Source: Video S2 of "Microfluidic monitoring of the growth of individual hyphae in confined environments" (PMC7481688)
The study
The authors grow two filamentous fungi, the soil isolate Talaromyces helicus and the model Neurospora crassa, in a transparent PDMS-on-glass chip. Two chambers are joined by 50 parallel straight microchannels, each 10 µm wide, 5.8 µm deep and 0.5 or 1 mm long. Mycelium is seeded in one chamber; the other can be perfused with glucose mineral medium or left static.

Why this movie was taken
It is a time-lapse of several neighbouring microchannels in one field, used to follow hyphae under lateral confinement. It is transmitted light with no fluorescent marker; the horizontal pairs of lines are channel walls. The caption names neither species nor condition; the hyphal width and channel geometry suggest T. helicus, but this is not certain, and whether medium was flowing is unknown. The seeded chamber is probably on the left. Images were taken every 10 min for T. helicus (5 min for N. crassa); no clock is printed. Scale bar 50 µm.

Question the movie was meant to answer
How do hyphae behave over time inside narrow straight channels, and does this differ between channels?

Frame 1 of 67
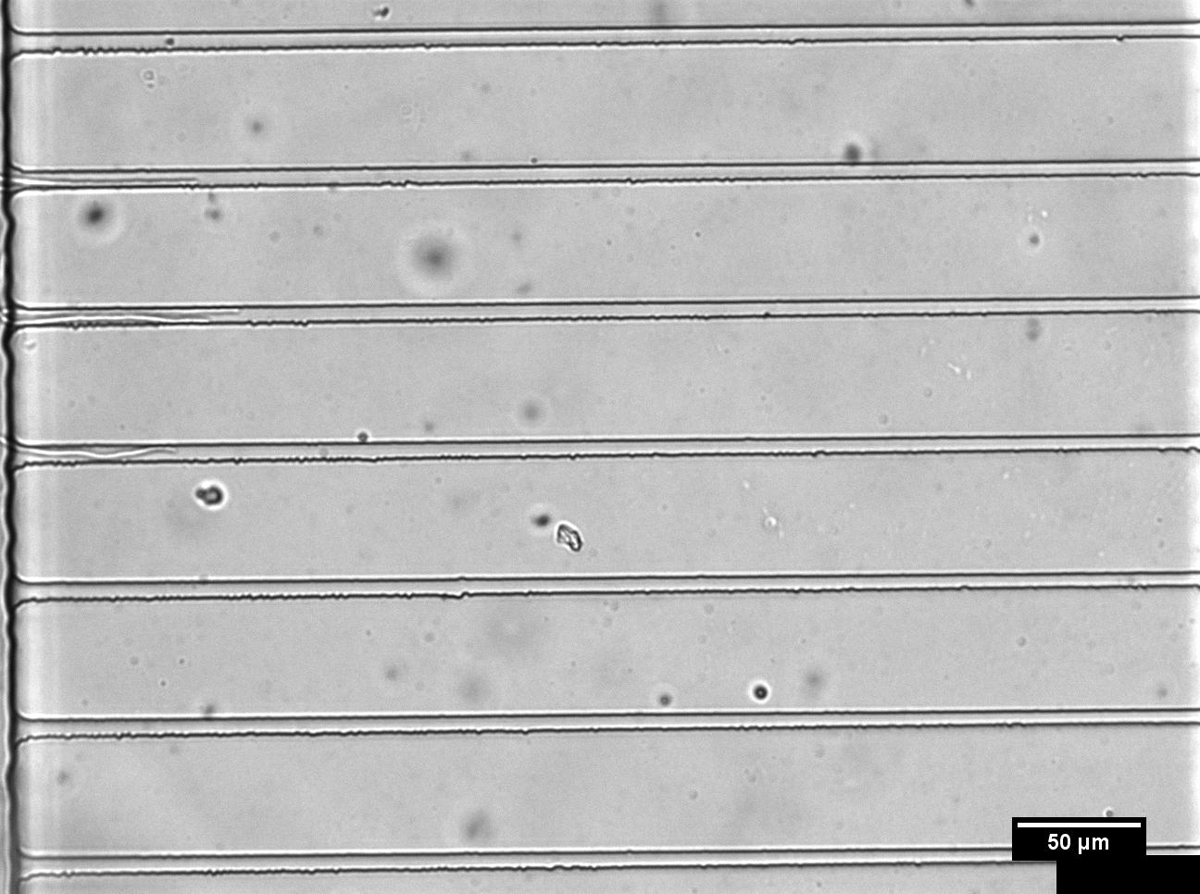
The system is a fungal colony sending single hyphae into channels 10 µm wide. A hypha is a walled tube under turgor that lengthens only at its tip. Work in other filamentous fungi shows that motors carry vesicles of membrane and wall-building enzymes to an apical cluster, the Spitzenkörper, which helps set growth direction. The soft new wall yields at the apex and stiffens behind it, so the older tube should stay put while the tip advances. Cytoplasm from the mycelium behind supplies material, and branches can start new tips. The channels ask what a tip does when it can barely turn, and whether neighbouring hyphae behave alike.

Invasion has already begun: hyphae occupy three adjacent channels, with tips roughly 60–85 µm past the mouths, while the other channels look empty. All extend from the left-hand opening, which supports that side as the seeded chamber. The middle of the three channels seems to hold two hyphae, one tip slightly ahead, either separate entrants or branches of one parent outside view. At about 2 µm across, the hyphae do not fill the channel; the lowest one undulates, so its tip has probably been changing heading within the free space. One frame cannot show whether the tips are growing.

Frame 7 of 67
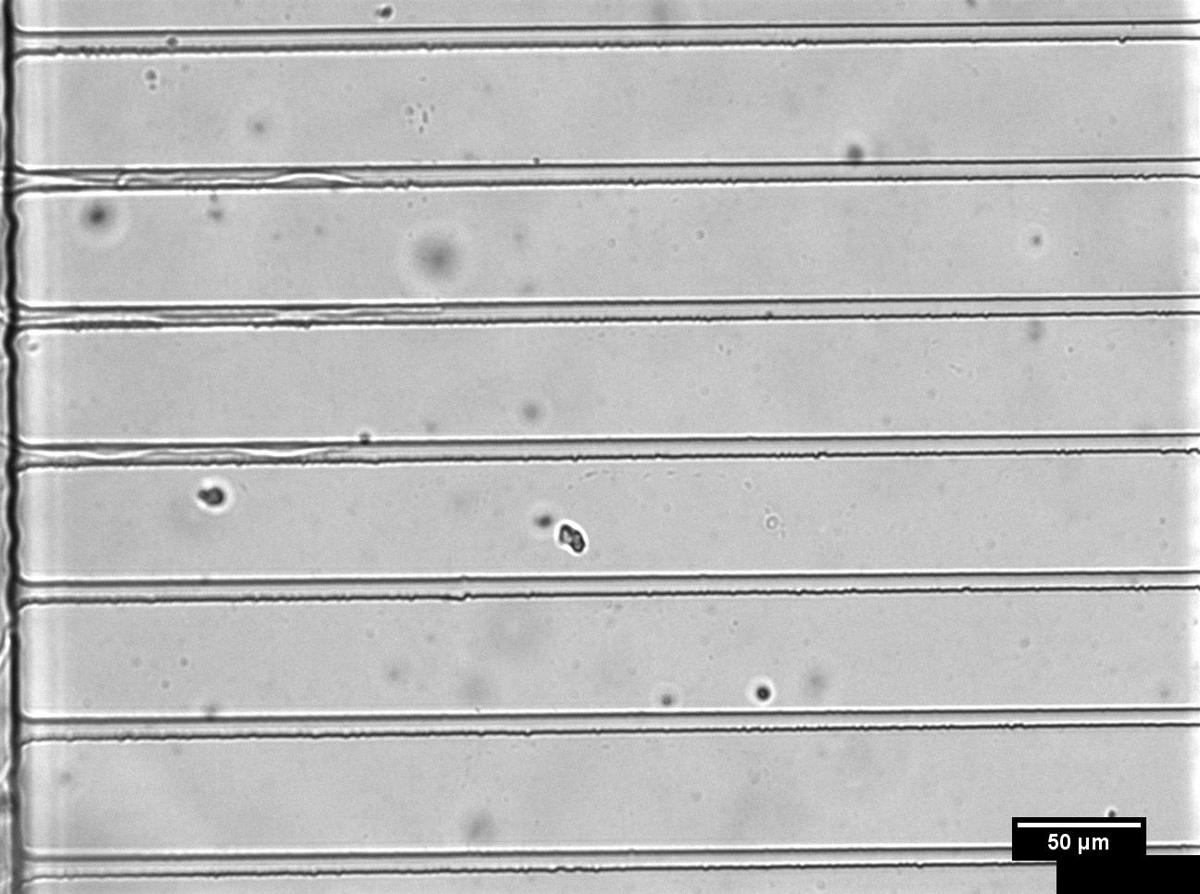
The three occupied channels are lengthening by apical growth. Each leading tip advances at every step, covering about 65 µm in the upper and lower channels and 80 µm in the middle one, or roughly 1.1–1.3 µm/min at the expected 10 min per frame. This pace does not identify the species: the 10-min interval already assumes *T. helicus*, and confined *N. crassa* has been measured elsewhere at anything from 0.8 to about 4 µm/min (PMC12109565, PMC8092280). Bends behind the tips stay in place as new tube is added ahead, as expected if the older wall has stiffened.

In the upper channel the parent hypha starts a lateral branch around frame 3, well behind its tip. The branch crosses the channel, meets the opposite wall and turns forward along it. The parent tip keeps its pace, so supply from behind is probably enough for both. A second hypha also seems to enter that channel around frame 5. The leading tips veer and realign without stalling; wall contact is probably redirecting them. The middle channel's second hypha advances too, close behind the leader, while the other channels still look empty.

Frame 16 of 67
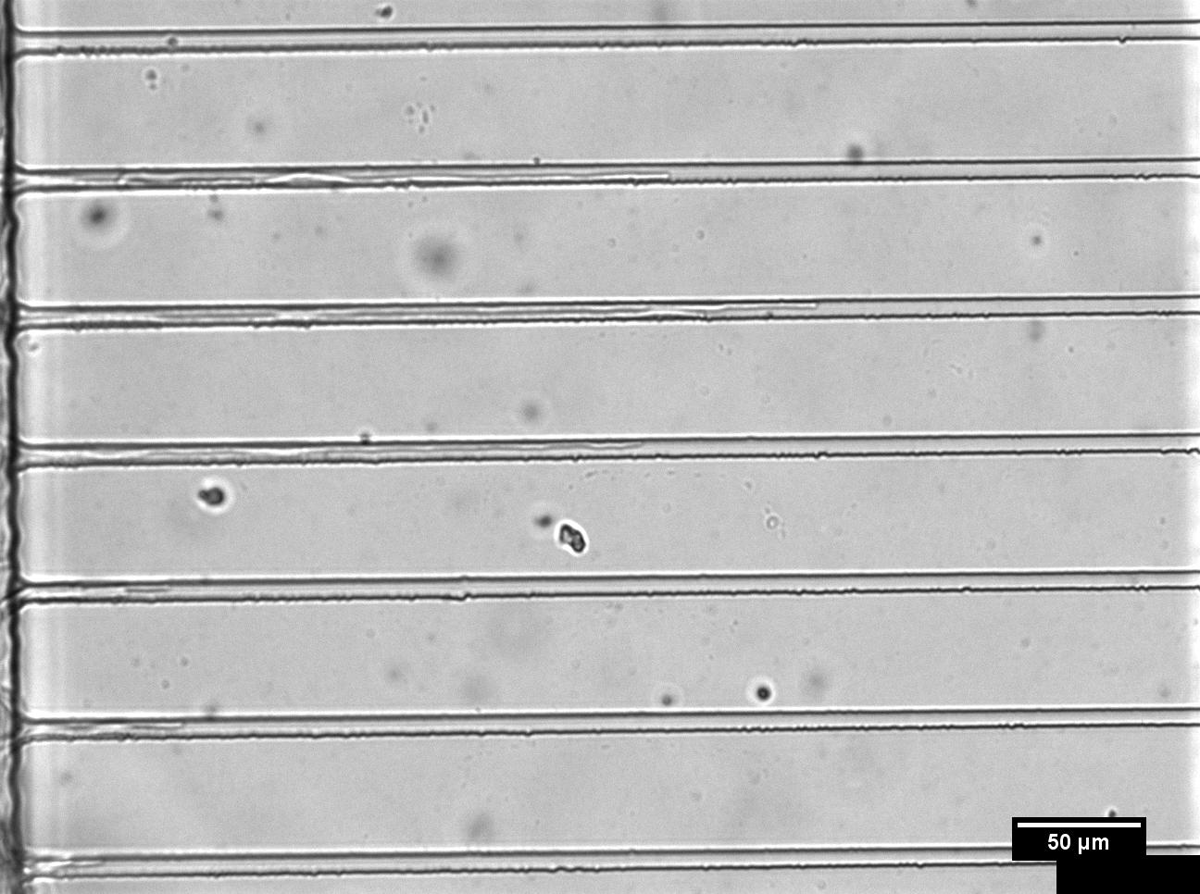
The colony is recruiting more channels while the pioneer tips keep extending without a visible stall. A hypha reaches the mouth of the channel below the original three around frame 10, entering obliquely and then aligning with the channel; its tip is now about 60 µm inside. The next channel down has a similar invader, and a hypha that reached the lowest channel around frame 13 is about 30 µm in, while the top channel still looks empty. This stagger probably reflects when the colony margin reaches each opening, rather than a difference between channels.

The pioneers add roughly 125 µm in the upper and lower channels and 155 µm in the middle, about 1.4 and 1.7 µm/min at the expected 10-min interval. That is faster than before, so lengthening has not yet outrun supply of cytoplasm and wall material. The new hypha below them manages about 0.9 µm/min, perhaps because its tip is less established.

The newer tube in the upper and lower channels is straighter than the undulating part behind, so wall contact is probably now keeping those tips aligned.

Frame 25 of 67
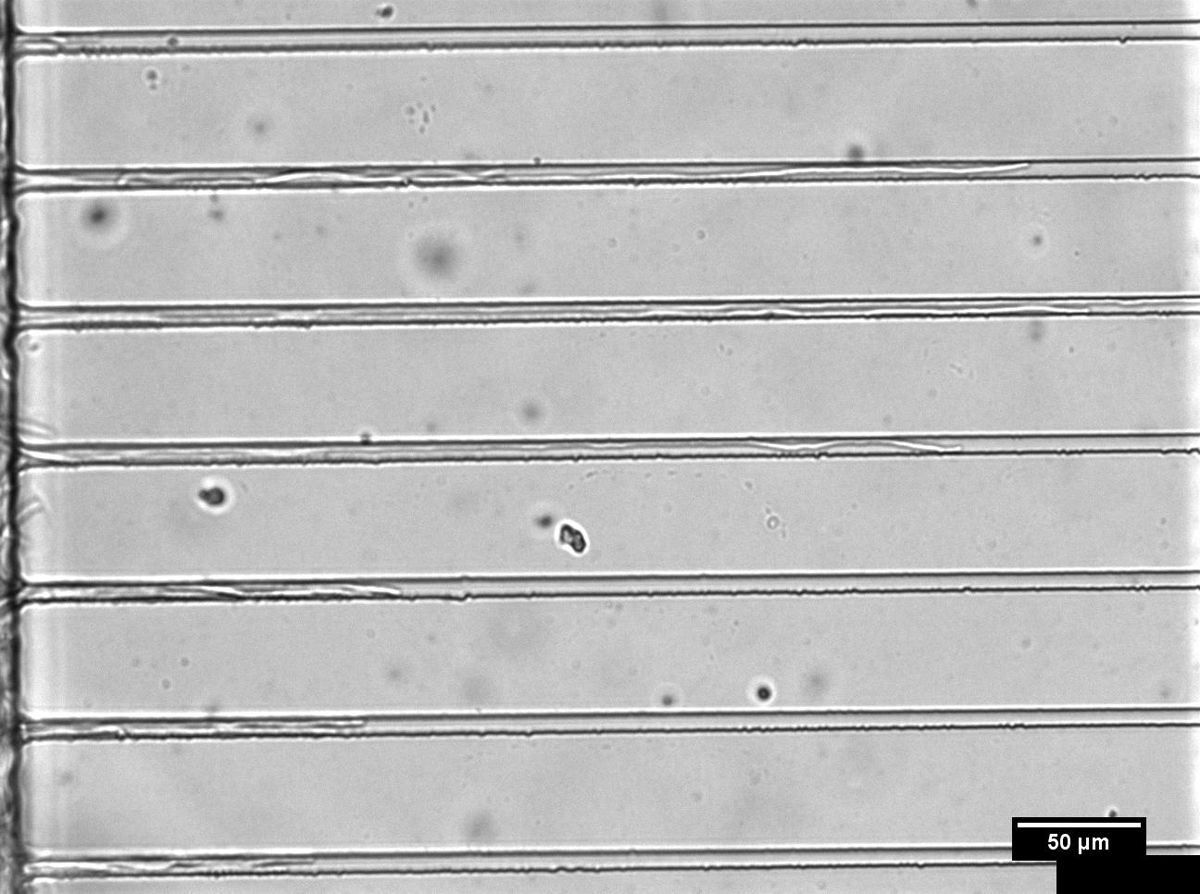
The colony is now filling channels behind the pioneers as well as extending them. At the expected 10-min interval, the upper, middle and lower pioneers average about 1.6, 1.8 and 1.4 µm/min, and the middle tip leaves the field. Supply evidently still keeps up over hundreds of micrometres of tube. The lower pioneer crosses to the opposite wall near frame 21 and swings back, so walls deflect tips without locking their heading, which weakens my earlier idea about alignment.

Later invaders advance near 1.0 µm/min, but the leading tip in the second-lowest channel stops after frame 23 while its neighbours continue. This suggests a local fault, perhaps in its apical secretion or supply, rather than a shared nutrient shortage; it may be only a pause.

A second hypha enters the lower pioneer's channel around frame 22, another tip follows the upper pioneer, and the top channel now has an entrant. Hyphae also appear beyond the chamber edge between mouths, possibly wedging between PDMS and glass.

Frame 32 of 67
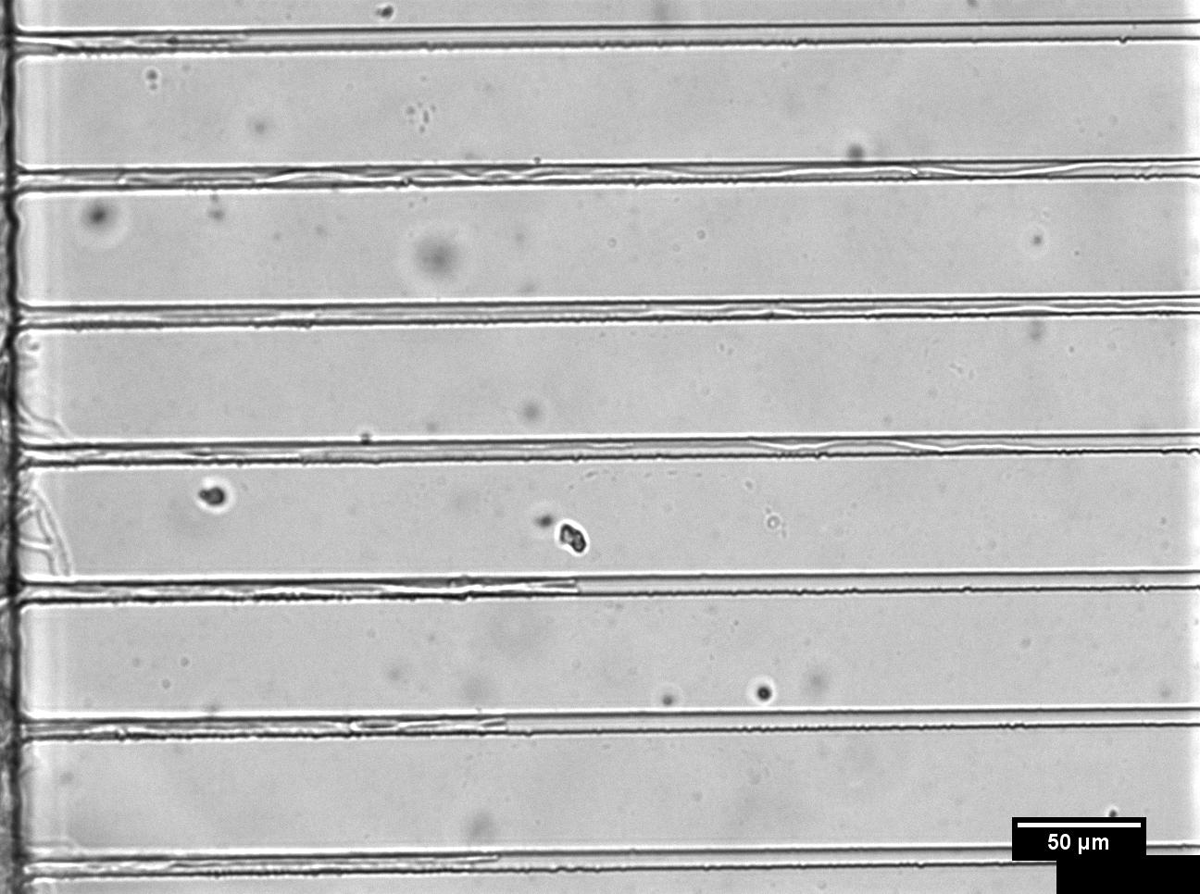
The tip that had stopped in the second-lowest channel is growing again. It holds still from frame 23 to frame 25; at frame 26 its end shifts to mid-channel as a rounded bulb, and by frame 27 two thin tubes lead away from that spot, one along each wall. They gain about 55 µm by frame 32, so the stop looks less like the lasting supply fault I suggested than a reset. In *N. crassa*, branching at the apex is preceded by retraction and loss of the Spitzenkörper (PMC6613077), and a similar split would fit here. However, a second hypha trailed only about 10 µm behind at frame 25, and its steady pace would bring it level by frame 26. One of the two tubes may therefore be this follower squeezing past, so a split is possible but not shown.

The other late tips keep near 1.0 µm/min at the expected 10-min interval, and the top-channel entrant is now about 90 µm in. The upper pioneer leaves the field at roughly 1.3 µm/min, down from about 1.8 earlier.

Hyphae outside the channels, at the chamber edge, arch toward neighbouring channel walls. One group reaches the lower pioneer's channel, and a tip slips in from the side at frame 27 and grows on down the channel, which fits wedging beneath imperfectly sealed PDMS; another reaches the next channel's wall.

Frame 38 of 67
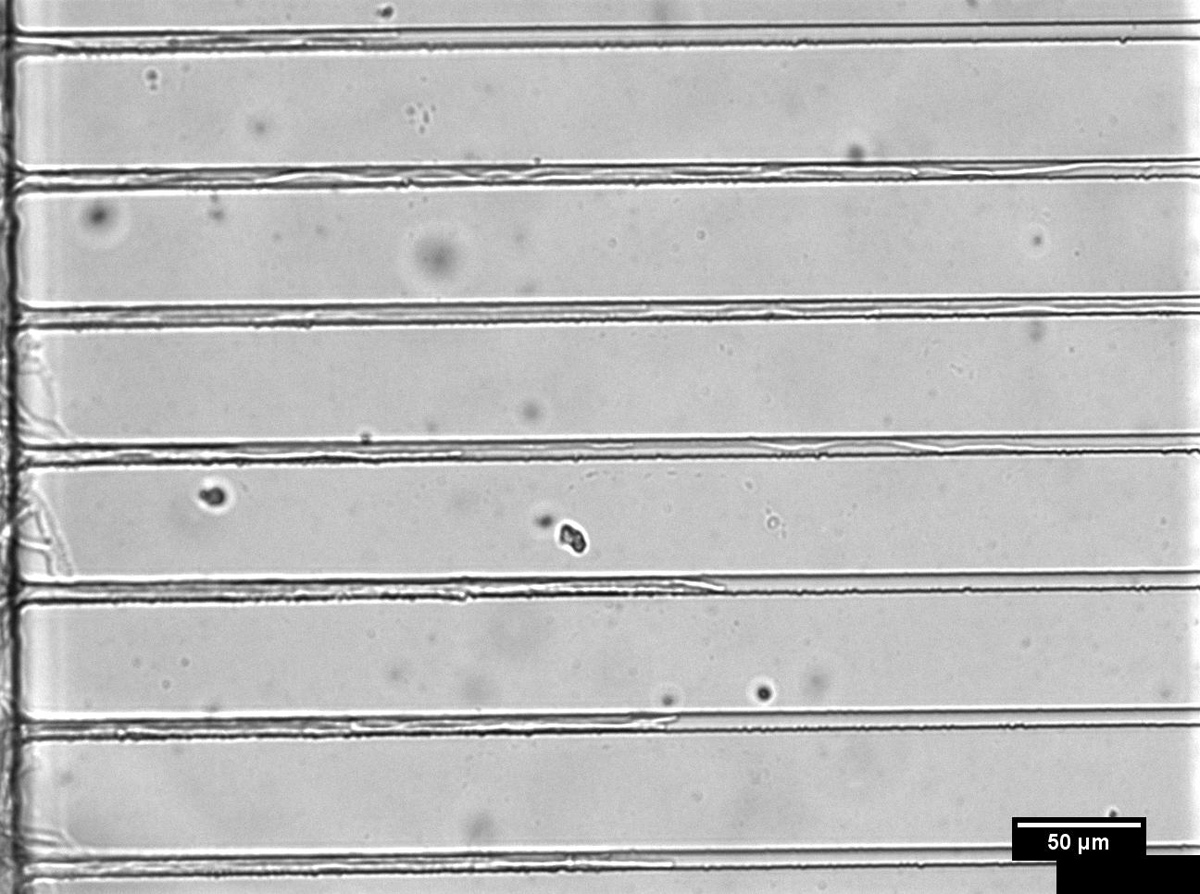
The late invaders are in steady apical extension, so the colony still delivers wall material and turgor to all of these tips at once. At the expected 10-min interval, the top-channel tip and the one just below the original three gain about 60 µm (1.0 µm/min), and the lowest two about 70 µm (1.1–1.2 µm/min). The second-lowest channel is the one whose tip had stopped, so the arrest left no lasting growth penalty at its front.

These tips, now up to about 290 µm inside, remain slower than the pioneers were at similar depth. That weakens my idea that they were merely not yet established; they may be lower-ranking branches or share supply with more tips.

The leading tip below the original three swings from one wall toward the other, another deflection without a stall. The follower in the lower pioneer's channel advances about 65 µm, keeping pace with these leaders.

At the chamber edge, another hypha arches to the lower pioneer's channel around frames 33–35, and hyphae have also pushed out beside the lowest channel. The group at the next wall gains little beyond it, so the wall probably blocks it.

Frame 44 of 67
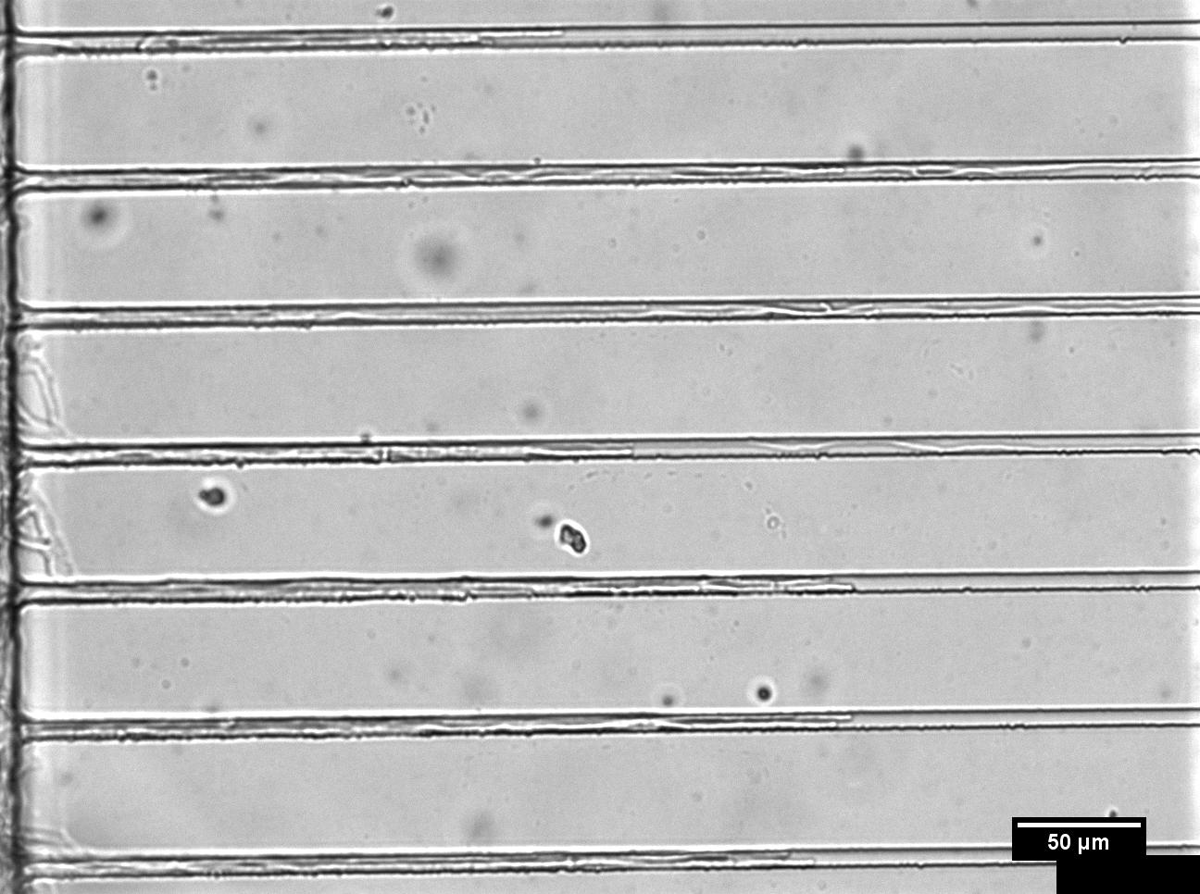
The fungus is now adding tube at the leading edge and also packing more hyphae into channels already colonised. At the expected 10-min interval, the leading tips gain about 65–70 µm in the top and second-lowest channels (1.1–1.2 µm/min), but only 50–60 µm in the lowest and the one just below the original three. The shortfall comes mainly from a brief stop: both tips stand still between frames 40 and 41 and then move on. At its stop the lowest tip carries a small knob on its flank just behind the apex, which suggests a transient loss of apical polarity. The channel between these two shows no stop, so a shared nutrient shortage is unlikely.

A follower in the lower pioneer's channel advances about 70 µm at 1.2 µm/min, so occupied channels still support growth. Behind its tip, a short transverse link appears at frame 41 and persists; it is probably a lateral branch wedged across the channel, or possibly a bridge by hyphal fusion, which needs cytoplasmic exchange to confirm.

At frame 42 a short side branch appears deep in the middle pioneer's channel, crosses to the opposite wall and turns back toward the seeded chamber, so branches do not always turn forward. Nearer its mouth, a follower that entered around frame 32 is now about 100 µm in. The group at the next wall remains blocked.

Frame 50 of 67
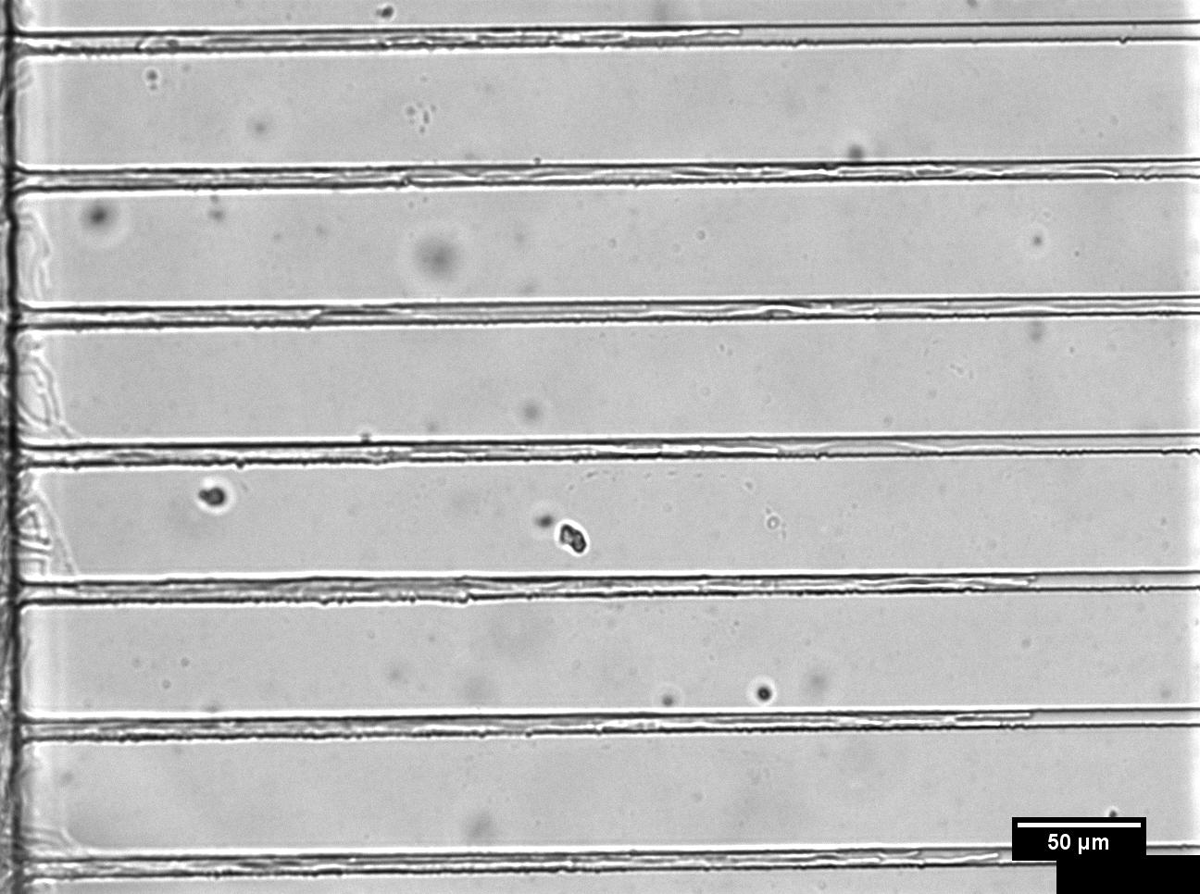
The colony keeps driving its advancing tips forward while followers fill the channels behind them. At the expected 10-min interval, the leading tips gain about 70–75 µm (1.2 µm/min) in the top channel, the second-lowest channel, the lowest and the one just below the original three. The two tips that had briefly stopped are therefore back at full pace, so the stop was a transient event at the apex rather than a fixed limit of those hyphae. None shows a growth penalty from its lengthening tube.

In the middle pioneer's channel, the follower crosses obliquely from one wall to the other around frames 46–47, about 125 µm in from the chamber edge, and then runs forward along the opposite wall at about 1.0 µm/min. The wall probably redirects its tip, as it did for the earlier tips. In the upper pioneer's channel a newer group of followers has its front about 165 µm in by frame 50.

The leading follower in the lower pioneer's channel slows to about 0.8 µm/min between frames 45 and 48 and then recovers. At the chamber edge, new hyphae arch out above the middle pioneer's channel, and the first ones appear beside the top channel, so lateral wedging is spreading, while the group at the next wall remains blocked.

